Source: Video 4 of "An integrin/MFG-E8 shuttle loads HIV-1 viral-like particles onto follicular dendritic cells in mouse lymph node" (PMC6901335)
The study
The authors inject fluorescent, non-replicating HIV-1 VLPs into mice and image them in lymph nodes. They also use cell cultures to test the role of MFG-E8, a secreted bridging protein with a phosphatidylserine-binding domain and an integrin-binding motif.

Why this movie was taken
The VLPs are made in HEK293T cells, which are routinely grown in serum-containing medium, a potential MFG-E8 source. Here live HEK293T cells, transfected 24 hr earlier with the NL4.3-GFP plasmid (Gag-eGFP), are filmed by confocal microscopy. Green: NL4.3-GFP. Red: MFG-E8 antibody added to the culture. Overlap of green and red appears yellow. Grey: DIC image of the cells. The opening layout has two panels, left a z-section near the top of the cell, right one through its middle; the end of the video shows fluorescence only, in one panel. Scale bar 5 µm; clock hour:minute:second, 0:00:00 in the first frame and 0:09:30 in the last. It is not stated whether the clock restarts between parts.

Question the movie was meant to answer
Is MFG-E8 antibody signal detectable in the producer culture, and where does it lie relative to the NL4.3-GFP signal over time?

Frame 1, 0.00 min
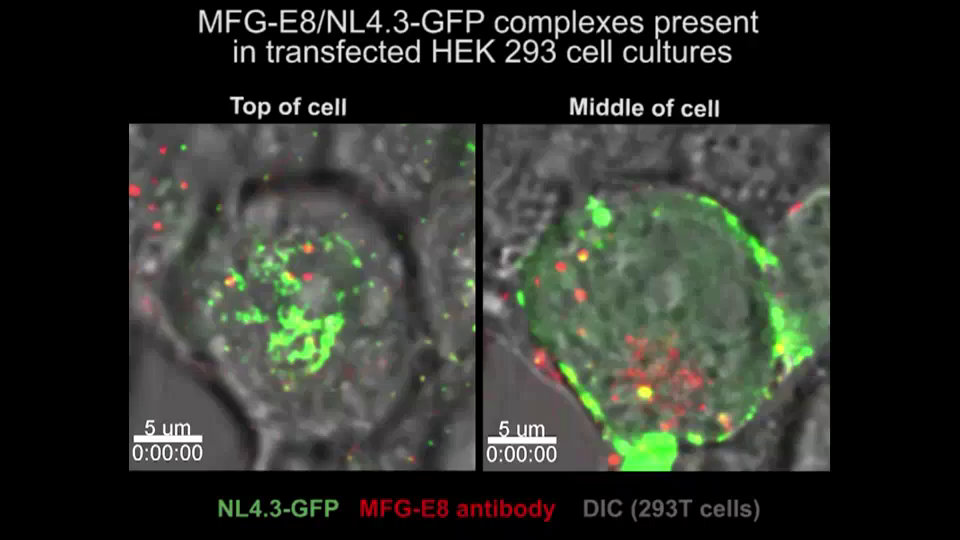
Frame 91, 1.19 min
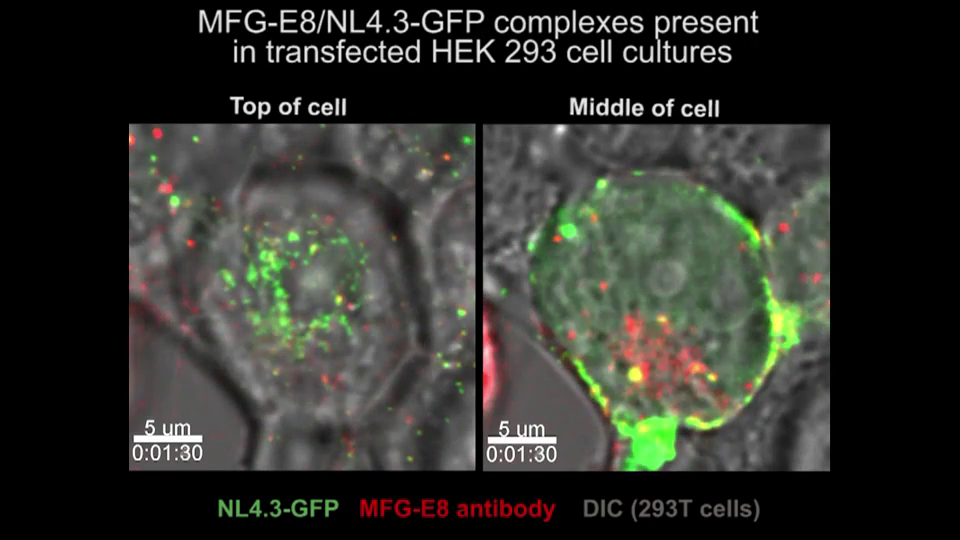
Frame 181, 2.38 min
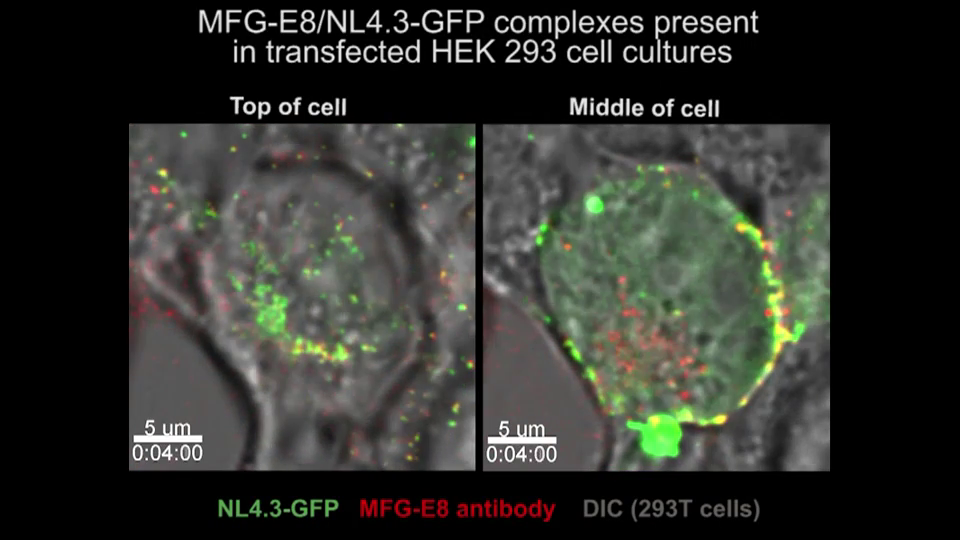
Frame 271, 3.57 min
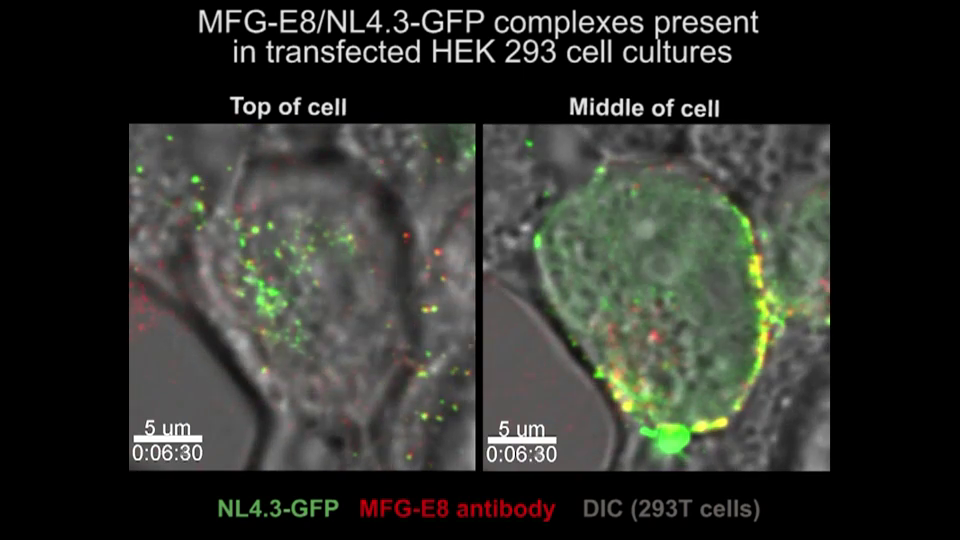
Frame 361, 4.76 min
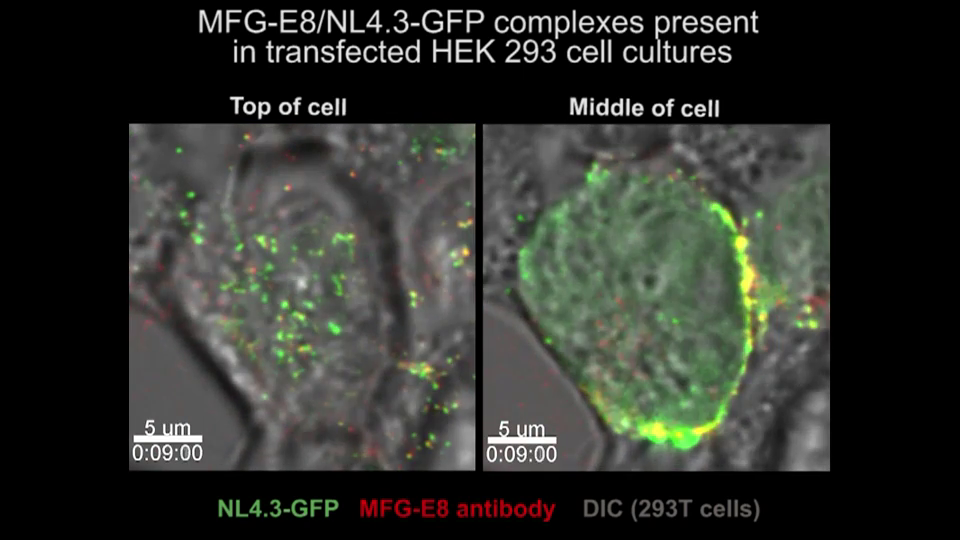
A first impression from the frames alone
MFG-E8 signal is strong inside the cell before most of the Gag-rich cortex is labelled. Seen: at 0:00 a bright perinuclear MFG-E8 cluster coexists with contact cortex that is mostly Gag alone; the cortex becomes double-positive over the next 80-90 s. Expected: antibody added outside should reach exposed surface antigen before endosomes. Inference: surface MFG-E8 may have been internalised before filming, cortical Gag may at first sit under membrane that exposes no ligand, or internal MFG-E8 may be recycled outward. Nonspecific antibody uptake or a shifting section could also give this order. The time of antibody addition is not given.

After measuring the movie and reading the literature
Antibody glows inside cells before virus-rich edge
In one filmed virus-producing cell, MFG-E8 antibody is already inside at the start while much of the virus-rich edge is unlabelled; the edge gains label within about a minute, before the internal label fades, so the internal store is unlikely to have supplied that first gain.

What is missing comes first: nothing here gives the time of antibody addition, marks endosomes or reports phosphatidylserine, so the cause cannot be settled. The evidence is one main cell in one movie, seen in two sequences, and one neighbour sharing its contact.

The order is there, with limits. In the mid-cell section at 0:00 the perinuclear cluster is bright, while 9% of Gag-rich rim pixels are red-positive. This reaches 29% at 60-90 s; on the right and bottom arc it goes from 22% to 62%, then 74% by 2-3 minutes. The fluorescence-only replay shows the same trend, but a third of its Gag-rich rim is already red at 0:00. The neighbour's junction gains red over 90-120 s while its interior is also rising, and its interior then falls. Compression and bleed-through do not account for this.

The first reader missed that the internal pool itself rises, peaking at 50-80 s, before losing 72-80%. In part 1 the edge gains 2.2 units before that peak and 0.05 after it, against an internal loss of 8.1. Outward recycling therefore does not readily explain the first edge gain. In the replay half the gain comes later, so a late contribution stays open.

Two measurements pull in different directions. Gag puncta outside the main cell redden, median R/G 0.33 to 0.46 within about a minute and 0.68 by 4-5 minutes, suggesting that labelling was still progressing; they are few, untracked, and fall back later. Yet the Gag cap on top stays mostly unlabelled, and the left and top edges do not gain. That favours site-selective exposure or binding. I put ongoing labelling with prior uptake at about 0.45 and local exposure during filming at about 0.25.

A dark isotype panel argues against generic uptake, but it is one still of unstated incubation. Later internal fading may be bleaching, dispersal, degradation or movement out of plane. In Fig. 5B, red spots vanish within two minutes while GFP remains, although outside red puncta in this movie dim by only 20-30%.

The paper shows this movie but describes antibody-positive particles; the word search found nothing on uptake in producer cells. Ten searches found no matching time course, and the review opened gives none in the passages read. This is a real labelling sequence in one cell, probably ordinary, worth a timed pulse-chase and not evidence for recycling.

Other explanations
1. Ligand or phosphatidylserine becomes exposed at particular Gag-rich sites during filming, perhaps through light or stage stress: about 0.25. For: gain is local to the right contact and bottom, while the top cap, left edge and Gag-bright bleb stay red-poor. Against: outside puncta also redden. No exposure probe.
2. Internal MFG-E8 recycled outward supplies the early edge: about 0.1. Against: the edge gains while the internal pool is still rising; in part 1 later loss has no matching rim gain; 30-s changes in core and rim barely anticorrelate (-0.19, -0.29). For a late contribution: part 2 rim gains 3.1 while the core loses 9.3.
3. Non-specific antibody uptake as the internal pool: about 0.1. Against: isotype and unstained panels dark, incubation unstated.
4. Section shift or cell shape change makes the order: about 0.1. Against: top section and both mid-cell sequences lack full edge label at 0:00, core GFP steady. For: the cell changes shape, and part 2 starts with more edge label.
5. Bleaching without refill explains the later internal fading: contributor, about 0.4, compatible with the others. For: in Fig. 5B red spots are gone by 1:59 while GFP spots remain. Against: outside red puncta peaks fall only about 20-30% (94 to 67-75), though these may be refilled or replaced. Dispersal, degradation or exit from the plane is not excluded.
6. Codec, bleed-through or display: under 0.05.

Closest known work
Nearest paper opened: PMC6901335 (the source) - same movie, same antibody; reports MFG-E8 on VLPs. Left as new: the internal pool and its timing against the edge, in 1 cell. PMC6805584 (opened, passages): review of phosphatidylserine on HIV-1 and infected cells and of MFG-E8 bridging enveloped virus to integrins; the passages read give no timing of MFG-E8 at or inside producer cells. Abstracts only, not opened: PMC5786336 (scramblase-dependent phosphatidylserine on Ebola particles; different virus), PMC3342280 (antibody access to HIV compartments in macrophages; different cell), PMC2653547 (membrane voltage and lactadherin binding; no Gag or uptake). Ten title/abstract searches returned no paper on the order of MFG-E8 uptake and edge label in HIV producer cells.

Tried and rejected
Automatic masks mis-segmented late frames; replaced by hand outlines. An earlier run returned nothing. Codec change and bleed-through tested and rejected. Whether part 2 is another plane: cross-correlation green 0.67-0.82, red 0.52-0.64, undecided. Recycling as the early source: not supported by the order of the curves. General antibody arrival: only partly supported, since outside puncta redden but the top cap, left and top edges do not fill. Videos 3 and 10 uninformative.

